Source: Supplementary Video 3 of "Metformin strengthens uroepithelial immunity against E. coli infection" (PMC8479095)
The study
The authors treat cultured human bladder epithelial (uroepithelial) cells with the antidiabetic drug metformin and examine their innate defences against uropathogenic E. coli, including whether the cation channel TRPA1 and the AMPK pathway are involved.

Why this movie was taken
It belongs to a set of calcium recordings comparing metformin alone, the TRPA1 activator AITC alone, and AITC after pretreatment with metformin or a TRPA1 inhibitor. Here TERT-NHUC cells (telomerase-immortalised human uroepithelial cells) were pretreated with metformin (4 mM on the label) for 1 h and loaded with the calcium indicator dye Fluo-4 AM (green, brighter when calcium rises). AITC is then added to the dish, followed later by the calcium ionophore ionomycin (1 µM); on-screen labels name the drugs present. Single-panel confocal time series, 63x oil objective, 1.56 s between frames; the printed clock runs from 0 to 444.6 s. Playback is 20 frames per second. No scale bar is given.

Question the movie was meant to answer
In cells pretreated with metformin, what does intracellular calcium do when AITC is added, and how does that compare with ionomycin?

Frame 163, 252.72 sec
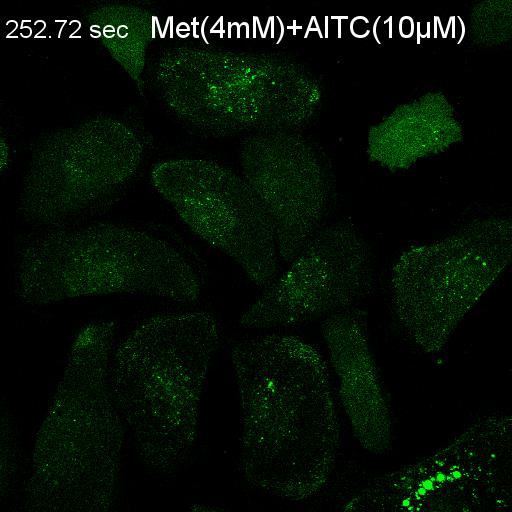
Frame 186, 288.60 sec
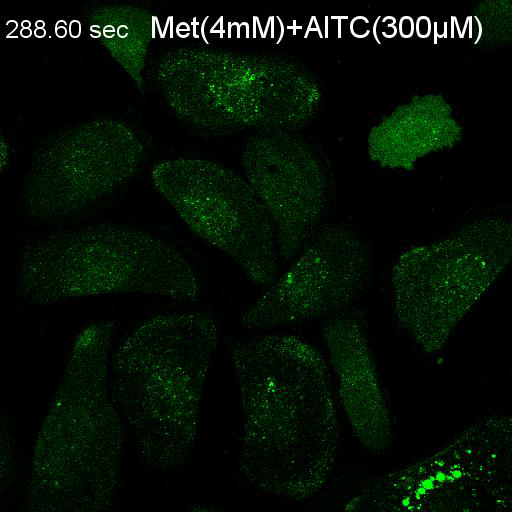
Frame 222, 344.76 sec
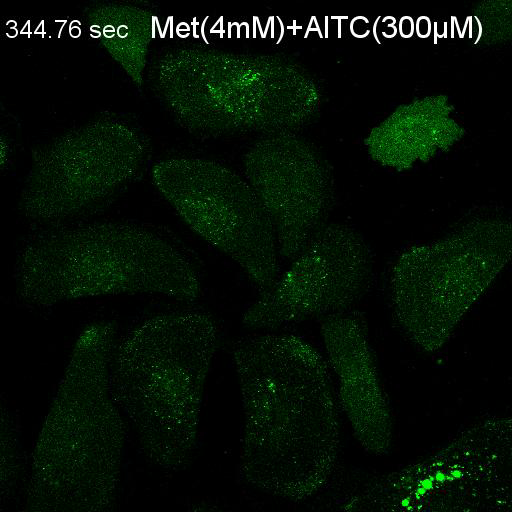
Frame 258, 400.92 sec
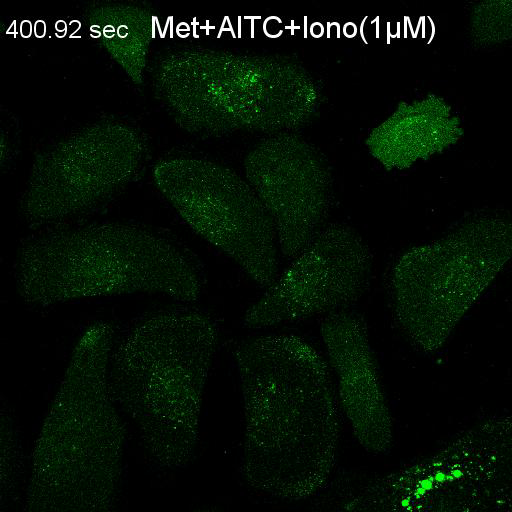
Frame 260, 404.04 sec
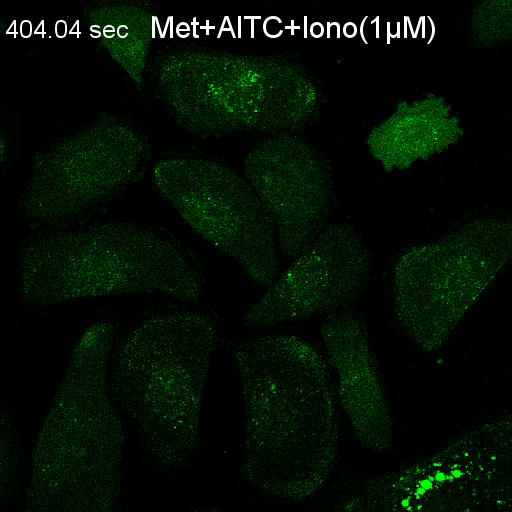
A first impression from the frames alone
Perinuclear organelles do not brighten at high AITC after metformin, and the left cell of the central pair even loses granule contrast. The frames show granules keeping their places without brightening under 300 µM AITC. In the left cell of the central pair the perinuclear grain looks weaker and more diffuse from about frame 204. My notes record strong, lasting perinuclear brightening in the study's AITC-alone recording. The missing part may therefore be organelle calcium as much as cytosolic entry. It is known that metformin can inhibit mitochondrial complex I, and that mitochondrial calcium uptake depends on membrane potential. Inference: metformin might lower organelle loading without blocking TRPA1 itself. Focus drift and a different dye load between dishes are serious alternatives.

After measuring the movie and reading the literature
AITC lights up granules mainly without inhibitors
In one dish without pretreatment, 300 µM AITC made granules near the nucleus brighten in 16 of 17 bladder cells, against 0 of 13 cells after metformin and 2 of 12 after a TRPA1 blocker, while a smaller diffuse rise remained in most pretreated cells, so the missing granule response is not special to metformin.

Not testable here: which organelles the granules are, whether TRPA1 drives them, and whether the result repeats in another metformin dish. Each condition has one movie. The paper's own calcium graph, Fig. S2, could not be opened.

The first reader saw that granules near the nucleus do not brighten under 300 µM AITC after metformin. That is correct: 0 of 13 cells exceed 1.3 times their value just before (median 0.89). The same measurement finds brightening in 16 of 17 cells of the AITC-alone movie (median 3.71; a check, visible).

Two parts need correcting. First, the diffuse signal is not flat. It steps up by a median 18%, clearly in 11 of 13 cells, within about 25 s of the 300 µM label. Adding metformin alone gives no step. Second, the left cell of the central pair loses grain, but mostly during the 10 µM period, not from frame 204, and the three other cells measured beside it also fall while the image drifts slowly.

The decisive comparison is the TRPA1 blocker movie. There granules brighten in only 2 of 12 cells (median 1.10), although the diffuse signal rises 37-46% in all 12. So granule loss does not require metformin, and nothing specifically supports a mitochondrial action. Metformin is slightly lower than the blocker (p=0.011), but one dish each cannot make that a mechanism. A weak late granule rise may remain with the blocker.

What survives is a caution about the published reading. In the AITC-alone dish the large signal is mainly granular and slow: the median diffuse rise is complete by about frame 185, and granules climb for over a minute afterwards. The paper describes influx that both pretreatments prevent. These movies show suppressed granules and a persisting smaller diffuse rise. In monocytes, A-967079 also removed only 35% of a 100 µM AITC signal.

The strongest counter-explanation is dye. After ionomycin the AITC-alone cells reach about 50 grey levels against about 200-244 in pretreated dishes, and their granules are relatively brighter from the start. Organelle trapping of such dyes is known. Two blocker cells with similar dye distribution do not brighten, but the match is weak, and no clean metformin match exists. Display black levels also differ, and axial focus and AITC vehicle were not tested.

Verdict: absent granule brightening confirmed in this movie; a metformin-specific organelle mechanism is not supported. Targeted calcium sensors in matched dishes with vehicle controls would decide.

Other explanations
1. Different dye distribution or gain between dishes (about 35% as main cause). For: after ionomycin diffuse signal is about 50 grey levels in AITC alone against 200 (metformin), 244 (A96), 173 (metformin only); granule-to-diffuse ratio before 300 µM is 4.5 against 1.1 and 1.4. Against, weakly: 2 of 12 A96 cells fall within the AITC-alone range (ionomycin 95 and 130; ratio 5.8 and 5.2) and do not brighten (1.10, 1.03). This is weak because those values lie above the AITC-alone medians, and within AITC alone cells with a higher ratio brighten less (rho -0.89; A96 -0.60). No clean metformin match exists: BR (1.05) is dominated by saturated blobs, like AITC-alone cell 20, which also fails (about 0.98). So this rival is not excluded.

2. Metformin lowers mitochondrial loading downstream of TRPA1 (about 7%). For: granules fail in 13 of 13 cells while a diffuse step remains in 11, and metformin is slightly lower than A96 (p=0.011). Against: A96 does nearly the same, and the diffuse step is itself smaller after metformin. Not tested with sensors or a potential dye.

3. Focus or drift hides the granules (about 3% for the absent response; likely contributes to slow grain loss). Drift below 1 px; granules remain visible. Axial focus was not measured.

4. Separate point: the diffuse step is a solution, vehicle or optical effect (about 25%). Against: no step on adding metformin. Not excluded: AITC vehicle, autofluorescence, axial shift, black-level clipping inflating folds.

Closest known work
PMC8479095 (source, opened): same movies, reports that metformin and A96 prevent the AITC response and suggests lysosomal TRPA1 activity. New here: separation of granule and diffuse signal, the residual diffuse step, and the dye-distribution caveat.
PMC8103899 (nearest outside paper, opened): Fluo-4 AM in human monocytes; 10 µM A-967079 reduced the response to 100 µM AITC by only 35%, EDTA by 67%. Same: a high-dose AITC signal partly survives A-967079. Left as new: a bladder epithelial line, single-cell imaging, and granules suppressed while diffuse signal remains.
PMC7181174 (opened): AM-ester dyes trapped in organelles can compromise cytosolic readings. Same dye behaviour; differs in dye (Mag-Fluo-4) and question.
PMC5506014 (opened): 5 mM metformin in LNCaP cells triggers ER calcium release and mitochondrial uptake. Differs: no AITC, and points to more mitochondrial calcium.
PMC4398422 (opened for AITC passages; abstract): formaldehyde releases ER calcium independently of TRPA1. Related off-target kind, other chemical.
Source references 17 (metformin and TRPA1 in neurons), 20 and 21 (lysosomal TRPA1) were not found and not read.

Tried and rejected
Fixed granule masks and picked puncta peak at the frames used for picking and decay as granules move, so masks re-chosen per window were used. First automatic segmentation merged metformin cells; replaced by seeded watershed. A check missed cell L; included in checks. A check returned no output and was rerun as a check. The post-176 slopes in a check include an ionomycin bin and are unused; likewise the late-window metformin-only granule values in a check (8 of 17 above 1.3) are ionomycin. Matching by dye distribution gave only two weak A96 matches and no clean metformin match. Fig. S2 graph could not be opened. Axial focus and a nucleus-only diffuse region were not measured.

